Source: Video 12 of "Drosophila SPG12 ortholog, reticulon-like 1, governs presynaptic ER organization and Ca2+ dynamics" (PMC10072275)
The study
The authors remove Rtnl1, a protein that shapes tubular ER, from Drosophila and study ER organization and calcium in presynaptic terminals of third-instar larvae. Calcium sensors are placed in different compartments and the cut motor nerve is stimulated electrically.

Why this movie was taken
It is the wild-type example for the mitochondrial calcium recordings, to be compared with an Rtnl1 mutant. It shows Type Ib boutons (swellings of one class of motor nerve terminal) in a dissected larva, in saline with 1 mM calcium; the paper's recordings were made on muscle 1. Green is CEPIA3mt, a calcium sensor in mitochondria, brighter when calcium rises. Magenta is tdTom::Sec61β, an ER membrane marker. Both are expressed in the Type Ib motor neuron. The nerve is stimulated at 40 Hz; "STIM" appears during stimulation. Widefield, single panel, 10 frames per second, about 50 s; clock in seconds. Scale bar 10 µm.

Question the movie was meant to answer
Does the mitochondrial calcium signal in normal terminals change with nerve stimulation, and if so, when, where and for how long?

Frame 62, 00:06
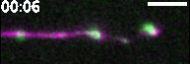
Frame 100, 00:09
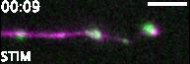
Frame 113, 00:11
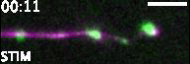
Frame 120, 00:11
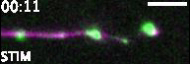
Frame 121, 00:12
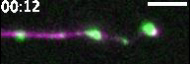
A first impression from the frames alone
Mitochondria stay silent for about 1.1 s of 40 Hz firing, then load calcium abruptly. Seen: the stimulus mark is present at frame 100 with CEPIA3mt still at baseline. The signal stays there for about 1.1 s (roughly 40 to 45 stimuli if each pulse fires the axon), then climbs steeply within two to three tenths of a second. Known: MICU proteins gate the mitochondrial uniporter cooperatively with cytosolic calcium, and mouse motor terminals reach half their mitochondrial response in 13 to 19 action potentials (PMC9133601), so this lag is long. Inference: fly motor mitochondria may act as a threshold detector that ignores brief bursts and switches on only in sustained firing. Fast matrix buffering, a low-affinity cooperative sensor, early conduction failures or a misplaced stimulus mark could also give a lag.

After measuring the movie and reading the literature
Mitochondrial signal starts late after stimulus label
In one fly recording the mitochondrial calcium signal begins about one second after the on-screen stimulus label, but no record of the actual pulses exists and the paper's averages rise without such a gap, so it cannot be taken as mitochondria ignoring brief firing.

The timing of the pulses in this recording cannot be checked, so what follows separates a measured gap from its unproven cause.

The gap is real. STIM appears at frame 100 and the mitochondrial sensor stays at baseline through frame 110 in 3 of 3 clusters bright enough to time. All three then rise together, with fitted onset at frame 110.5, half-maximum at 112-113 and 90% at 115. The thin cluster cannot be timed. The ER marker is steady, nothing jumps, and no frames repeat. Label to signal is about 1.05-1.1 s; the climb takes 0.4-0.5 s.

Does it repeat? A lag of a second occurs in 1 of 2 mitochondrial movies. The mutant movie lags about 0.7 s under the same label, although mutants have weaker cytosolic responses on average; a cytosolic threshold predicts the reverse, but this is one larva each. The label occupies frames 100-120 in 4 of 4 10-fps movies, which fits either a nominal overlay or a precise trigger. Against a loose label, 2 of 2 cytosolic movies follow theirs within 0.2 s, and both mitochondrial movies lag more than the cytosolic and Ib ER movies. Some genuine uptake delay is therefore likely.

The paper's figures argue against a general one-second silence. The wild-type Ib 40 Hz mean leaves baseline at about 10 s and is half-maximal near 10.7 s by my reading, half a second earlier than here; five-frame smoothing explains about 0.2 s of that onset difference. At 20 Hz, with about 40 pulses in the whole train, mitochondria rise inside the bar to a similar mean. That excludes a fixed need for 40-45 pulses, not a threshold in calcium. Individual traces are too coarse to rule out a late minority.

The likeliest cause is a train that started late relative to the label plus ordinary uptake delay (about 50%, inferred). Real switching (20%), sensor and buffering effects (13%) and failure of early pulses (12%) remain. A power-law rise from the label fits poorly, but a very steep sigmoid from the label is compatible with the noise, so the fits do not choose between them. Delayed uptake after several spikes is known from mouse motor terminals, and failure of single spikes to load mitochondria from cortical dendrites. What remains new is only the length of the gap, in one larva with unverified pulse times. Logged pulses with cytosolic imaging in the same terminal would decide.

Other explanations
(a) Real switch-like uptake in this terminal, with a threshold varying between larvae: about 20%. For: simultaneous onset in 3 of 3 timed clusters; flat 1 s; longer lag in mitochondria than cytosol across movies. Against: group mean rises from about 10 s, and V13 starts sooner. A fixed requirement of 40-45 pulses is excluded in the paper's data: at 20 Hz the full 2 s train holds about 40 pulses, yet wild-type Ib mitochondria rise inside the bar. A threshold in calcium rather than pulse number is not excluded. (b) Low-affinity cooperative sensor and matrix buffering: about 13%. A power-law rise from the label needs exponent 5.0 +/- 0.6 and fits poorly, but a very steep sigmoid started at the label (exponent at its limit of 500) leaves residuals 0.075, compatible with baseline noise (sd 0.048, 35 frames), against 0.050-0.055 for onset at 10.5-11.0 s. So a smooth but very steep rise is not rejected. (c) Early pulses failing to excite the axon: about 12%. Cannot be separated from a late train here; no cytosolic signal in this larva. (d) Noise, movement, saturation or duplicated frames: excluded.

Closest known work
Nearest opened: PMC9133601, mouse motor terminals with Rhod-2: rise detectable after about 5-10 action potentials, half-maximum after 13-19. Same: mitochondrial uptake delayed after train onset in motor terminals. Different: far shorter, other species and sensor. PMC10072275 (opened): source, same preparation and sensor; means follow cytosol with no 1 s gap. PMC7438849 (opened): same group; 10 s baseline and 2 s train; ER not mitochondria. PMC8906805 (opened): cortical neurons; mitochondria rise 'with a short delay', and a single dendritic spike gives cytosolic but no mitochondrial response, so dependence on activity pattern is known. PMC7055370 (abstract only): MICU1-MICU2 gatekeeping threshold. PMC7035162 unavailable. Left as new: only the length of the gap in one larva, whose start time is unverified.

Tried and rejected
First region set had wrong coordinates (redone). A slow onset-fit script returned nothing (redone). No movement or background signature of the true train start found in V12, V13 or V9. End-of-train landmark: decay too gradual. V7 too noisy to time; V9 timed only after pooling. Whole-mask traces of V5 and V6 in a check include overlay text and were not used; V6 regional traces still dip at the label, so its onset is approximate. In a check the V13 mean over frames 100-110 is 0.16 of peak because its rise has begun by then. My first draft called the steep-sigmoid fit implausible; its residuals do not reject it. Literature searches found no report of a 1 s mitochondrial silence in fly motor terminals, in open papers only.

